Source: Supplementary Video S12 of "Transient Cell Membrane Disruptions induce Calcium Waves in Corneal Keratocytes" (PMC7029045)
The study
The authors use a multiphoton laser to make a small, transient tear in the plasma membrane of one corneal stromal cell (keratocyte), and image calcium in that cell and its neighbours. They work with cultured human and mouse stromal cells and with pieces of donated human cornea.

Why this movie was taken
It shows keratocytes inside ex vivo human corneal rim tissue, pinned with the endothelial side up, in K-SFM medium with 1 mM calcium added. This is the calcium-containing control for a comparison with calcium-free medium. Green is Cal-520-AM, a calcium indicator dye that brightens when calcium inside the cell rises. Single panel, 20x objective, one thin optical section (about 1.8 µm). Stated rate is 1 scan per second, 50 scans, about 50 s. In tissue, the 820 nm laser pulse is repeated after every 3 scans. The red arrow points to the targeted cell; the white circle marks a cell the authors chose for a distance measurement. No clock or scale bar.

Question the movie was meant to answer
Does the calcium signal change in the targeted cell or in other cells of the tissue after laser wounding, and if so when and where?

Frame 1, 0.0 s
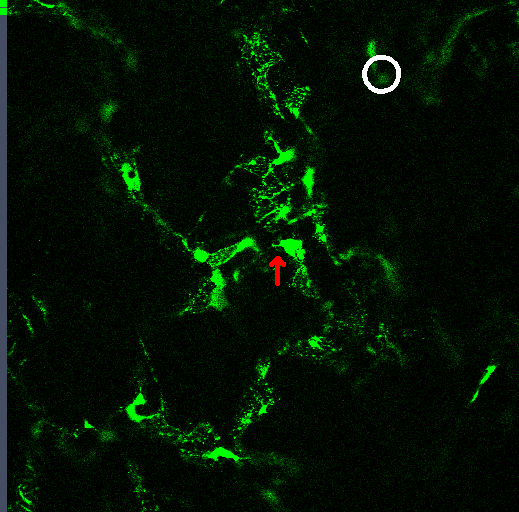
Keratocytes are the resident cells of the corneal stroma, sparse and flattened between collagen lamellae, which carry no dye and make up the dark expanses here. They maintain the matrix and, in other work, contact one another through long processes with gap junctions, forming a network that can pass signals. In this section, branched bodies and thin processes form chains around and away from the targeted cell, although one 1.8 µm slice cannot show which cells truly touch, and faint ones may simply lie partly out of plane.

A resting cell keeps cytosolic calcium around 100 nM, against roughly millimolar calcium outside and a loaded endoplasmic reticulum. A membrane tear should therefore let calcium rush in, and neighbours could respond through gap junctions or through released ATP acting on purinergic receptors and internal stores. The experiment tests whether and how far that happens in native tissue.

For now I read this as the starting state. Cal-520 is already strong in the targeted cell and several others, probably reflecting dye loading, cell thickness or prior stress from dissection as much as calcium, so saturated bodies may hide further rises. Grainy signal in thin parts may be dye in organelles. The distant circled cell is dim, leaving room to detect a rise.

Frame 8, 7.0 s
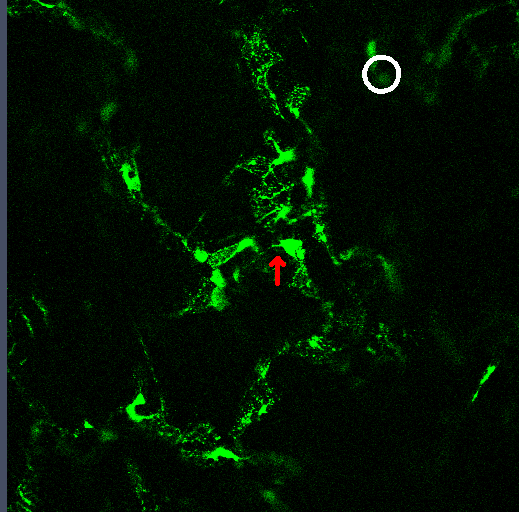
The keratocyte network holds its starting calcium level through these seven seconds, with no convincing rise in the targeted cell, its neighbours or the circled cell, and no travelling wave. A small block flashing outside the tissue at 0, 3 and 6 s matches the stated three-scan spacing, so it probably marks laser pulses, although whether the membrane has torn cannot be seen. A pulse may not yet have breached this cell, since collagen scatters light and depth weakens the focus, which is probably why pulses are repeated. Alternatively, a small influx could be hidden in the targeted body, where Cal-520 is already near saturation.

The section through the cells is also stable so far. Fine processes near the target and the dark, possibly nuclear, area in a distant cell keep their outlines through the last scan, and the granular signal in thin processes stays in place. Cal-520 therefore gives a steady resting pattern across the network, with no sign that cells distant from the pulses are releasing calcium spontaneously.

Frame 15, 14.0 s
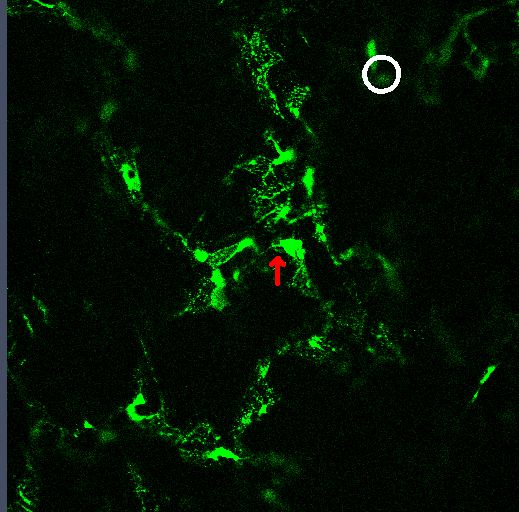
The keratocytes around the target still show no detectable calcium response: the targeted body, its process, the cell above and the dim spot in the circle keep their Cal-520 level. The block flash returns at 9 and 12 s, so further pulses have probably reached the tissue without visible spread from the target, either because the membrane has not torn or because any influx is hidden in the already bright cell body and too small or local to recruit neighbours.

Two distant structures do change. A loop-shaped cell beyond the circled cell brightens in steps at 10 and 13 s, to more than twice its starting signal, and a rod-shaped body that reaches into the circle brightens more modestly at 13 s. Each step falls one scan after a flash, and the large process beside the loop stays constant. A spreading signal should normally engage nearer cells first, so this is unlikely to be a wave from the target. It could be an independent calcium rise, perhaps provoked by the pulses, or a small depth shift bringing these cells into the thin section, since some processes elsewhere fade meanwhile.

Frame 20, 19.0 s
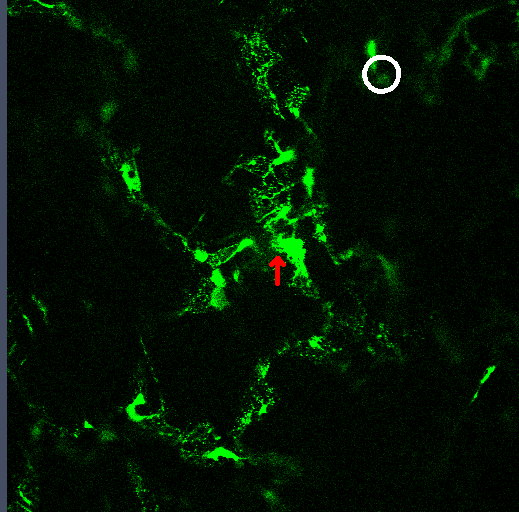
The targeted keratocyte now shows the first convincing calcium rise near the pulse site, probably because repeated pulses have finally breached its membrane and calcium is entering from the 1 mM medium. The response comes in two steps. Cal-520 signal fills out the cell body and the edge beside the arrow at 16 s, holds, then jumps at 19 s into the base of the process below. Each step comes one scan after the block flash (15 and 18 s), which supports reading that flash as the laser pulse. Since the body was already saturated, the rise shows mainly as previously dim parts of the cell lighting up. Release from internal stores may add to the influx.

At the same 19 s scan the lower strands of the cell above the target brighten nearly threefold while its core rises only slightly, so the signal enters that cell from the side facing the wound. A haze beside the wounded cell also appears abruptly and could be leaked dye, scattered light or thin processes brightening. The cell across the gap does not rise, and the circled spot holds steady. The distant loop-shaped cell stays near its raised level, and the rod reaching into the circle keeps brightening; both began before the target responded.

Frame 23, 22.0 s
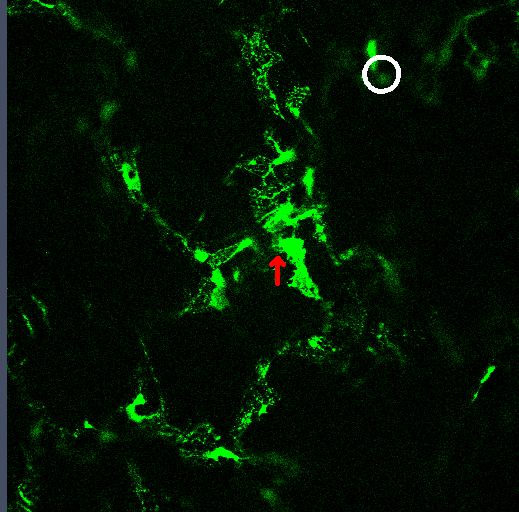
Calcium is now spreading from the wounded region through the rest of the targeted keratocyte, and the adjoining cell body above it has joined the response. The process below the target fills gradually, from its base at 19 s through its middle at 20 s to near its tip by 21–22 s, where grainy signal becomes almost solid. Such a front, taking seconds, fits calcium diffusing against buffers and pumps, probably boosted by release from internal stores.

The cell above, whose lower strands lit at 19 s, brightens through its core at 20–21 s and along its far strand at 21–22 s, so here too the signal runs away from the wound. It is either a coupled neighbour, receiving calcium or IP3 through gap junctions or responding to released ATP, or another part of the same cell, since its strands meet the target. The block flash returns at 21 s, but the spread was already under way, so the earlier pulse had probably started it.

The cell across the gap does not rise and the circled spot stays steady, so the response around the wound follows apparent contacts rather than spreading evenly outward. The rod reaching into the circle is still gaining signal, without a visible path to the target.

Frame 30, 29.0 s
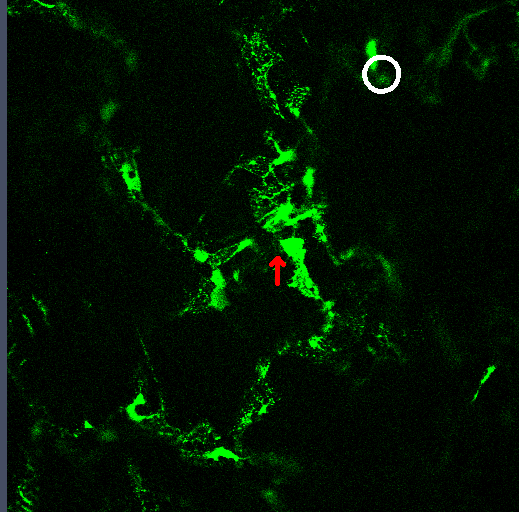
The calcium signal has now moved beyond the targeted keratocyte's lower process into the next link of the chain, while the target itself begins to recover. The thin link just past the process tip is dim and grainy through 24 s. Its near half more than doubles in signal at 25 s, and its far half follows by 27–28 s. This direction of filling, about three seconds after the tip filled, fits relay into a neighbour, by calcium or IP3 through gap junctions or by released ATP. A delayed rise in the target's own extension is also possible. Nearby structures barely change, so drift is less likely.

Meanwhile the target's edge beside the arrow fades below its starting level by 28 s and its process, brightest at 22–26 s, turns grainier by 28–29 s, although block flashes at 24 and 27 s suggest that pulses continue. Resealing with calcium pumping probably explains this; in laser-wounded breast cancer cells, calcium peaks after about 5–7 s as the hole closes (PMC7895973). Dye loss or bleaching could contribute. The cell above stays bright, and the facing part of the cell across the gap slowly fades. The rod reaching into the circle is now much brighter than at the start, and the circled spot begins to rise slightly from 26–27 s.

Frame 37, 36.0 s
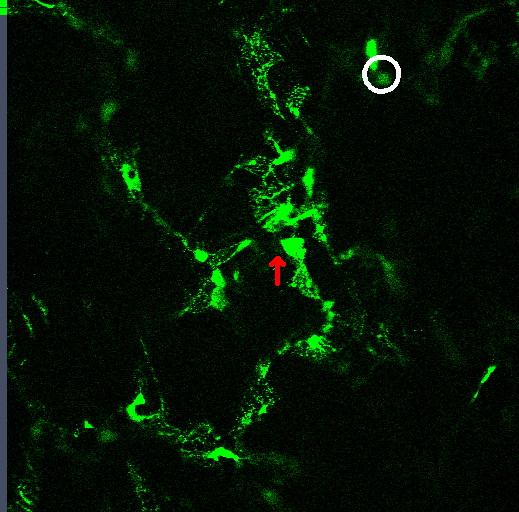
The calcium signal is moving one step further down the chain while it declines behind. The cell part at the far end of the thin link is a small bright spot with faint strands at 29–30 s; at 31 s the spot jumps in brightness and enlarges, reaching its peak by 34 s, and its far strands follow from 33 to 36 s. With the target's process tip filling at 21–22 s and the link from 25 s, this ordered sequence supports relay along contacts over slow drift in depth. Gap-junction passage of calcium or IP3, or short-range ATP release, could produce it. Link and patch each jump one scan after a flash (24 and 30 s), so either repeated pulses renew the drive or scanning pauses during a pulse and the true delays are longer than the scan count.

The target's lower process loses its solid signal and turns into a grainy mesh while the link stays bright. Since block flashes return at 30, 33 and 36 s, the target is probably clearing calcium despite continued pulses, with dye loss or bleaching still possible. The cell above stays largely bright, and cells further down the chain show no clear rise. The circled spot has risen to nearly twice its starting signal without moving or changing width, which favours a delayed calcium rise in a distant cell.

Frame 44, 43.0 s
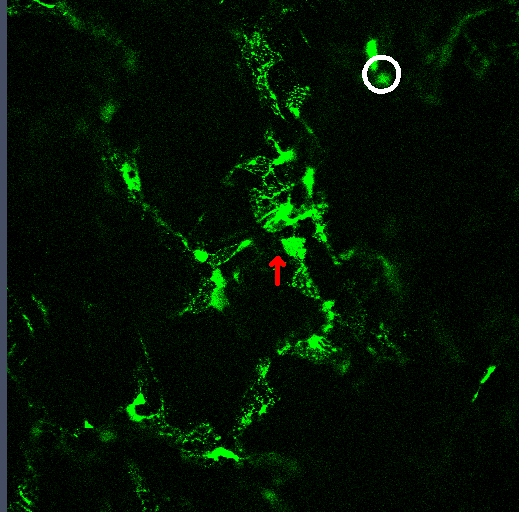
The targeted keratocyte keeps clearing its calcium while the signal still makes small advances beyond the link. The target's body, a solid block of Cal-520 signal at 36 s, turns speckled at its margins by 41–43 s, and its lower process fades further as a grainy mesh. The block flash returns at 39 and 42 s, so pulsing probably continues, which favours resealing and pumping keeping ahead of influx; dye loss or bleaching would look similar.

The branched patch beyond the link keeps a bright centre, slightly past its peak, while its far arm continues to gain signal. A faint spot beside its outer edge strengthens a little at 40–42 s and jumps at 43 s, probably a further cell part receiving the signal, although one drifting into the plane is possible. The next cells down the chain show no clear rise.

The circled cell's spot climbs steadily and is now about two and a half times its starting signal, with the same position and width. This is a clear late response rather than a flicker, plausibly to diffusing ATP since no connecting path is visible, though cells outside this section could also carry it. The cell above the target stays bright.

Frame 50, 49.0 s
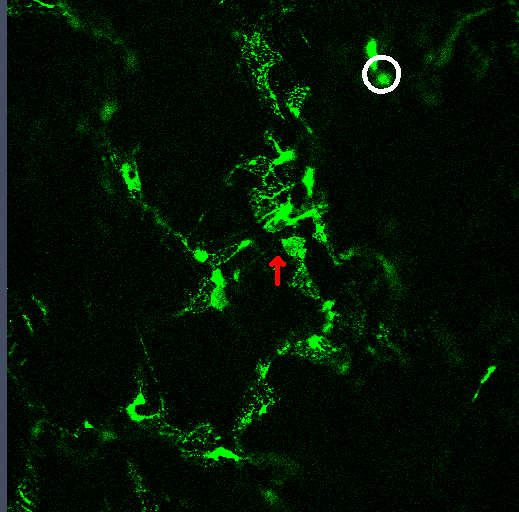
The targeted keratocyte continues toward a lower Cal-520 signal, and the relay down the chain has stopped advancing by the end of the recording. Its body, still mostly solid at 43 s, becomes mottled by 49 s and ends dimmer than at the start, and its lower process stays a dim, grainy mesh. Block flashes at 45 and 48 s suggest that pulses continue, so either pumping and resealing outpace new influx or later pulses no longer breach the membrane. Most other cells keep their signal, so imaging has not bleached the tissue generally, but dye escape or bleaching at the pulse site could lower the target. One arm of the cell across the gap has lost nearly half its signal while its lower part gained a little, which fits a slow depth shift there.

The link stays bright, while the branched patch dims slightly. The faint spot beside it persists without spreading, and the next cells down the chain stay steady. The signal probably weakened below what was needed to trigger them.

The cell above remains at about twice its starting signal, so recovery is uneven. The circled cell's spot is still rising, to about three times its starting level, so this distant response has not peaked when the recording ends.

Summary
Keratocytes form a sparse network between collagen lamellae, holding cytosolic calcium low against about millimolar calcium outside and loaded internal stores. Through 14 s, Cal-520 showed no convincing response around the target. The targeted cell then brightened in steps at 16 and 19 s, each one scan after a block flash that probably marks a laser pulse. This fits membrane breach and calcium entry, perhaps with store release. The adjoining cell above began to brighten at 19 s, from its side facing the target, and by 22 s the target's lower process had filled. The signal then moved down the chain, entering the thin link at 25 s and the branched patch at 31–36 s, before stalling. This order suggests relay by gap junctions or short-range ATP, though extensions of the target could account for part of it. Far away, the circled cell's spot rose from about 26 s to three times its starting signal by 49 s. The target's process faded from 28 s and its body by 49 s. Pumping and resealing may contribute, but the body ended dimmer than it began, so dye leakage or local bleaching probably matters too; other cells show little general bleaching.

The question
Largely answered. Calcium signal rises in the targeted cell at 16–22 s, then in structures that look like connected neighbours: above it at 19–22 s, and down the chain at 25–36 s. The circled spot follows from about 26 s and is still rising at 49 s, with unchanged position and width; the authors' caption calls it the farthest affected cell. The 14, 22, 36 and 49 s frames show this best. The cell across the gap shows no clear response. A rod reaching into the circle and a distant loop-shaped cell began brightening by 10–13 s, before the target, so they do not fit a wave from it; depth shift or independent activity is possible. One thin section cannot settle cell boundaries, and saturation hides amplitudes. Most steps fall just after a pulse mark, so true delays may be longer than the scan count. In the calcium-free companion (Video S11) the target and other cells also brighten, so added outside calcium does not seem essential, but this pair cannot divide influx from store release.

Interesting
1. The targeted body ends dimmer than at the start, and its small projection beside the arrow is lost by 36 s. This could mean dye escape through an incompletely sealed tear, bleaching, or local retraction. I am confident of the dimming, not its cause. A calcium-insensitive cytosolic dye and a membrane-impermeant dye added after the pulses would help separate these.

2. The upper cell, link and branched patch remain brighter than at the start at 49 s while the target fades. Neighbours may sustain store release or calcium entry, or simply keep their dye. I am fairly sure the difference is real. A ratiometric sensor, longer recording and store depletion would test it.

3. Near the wound, spread favours the apparent chain over the cell across the gap, yet the distant circled cell responds without a visible path. Contacts and a diffusible signal such as ATP may both act. Confidence is moderate for the pattern, low for the mechanism. Volume imaging and dye-coupling tests would map contacts; gap-junction blockers compared with apyrase or P2 antagonists, including effects on the circled cell, would separate routes.

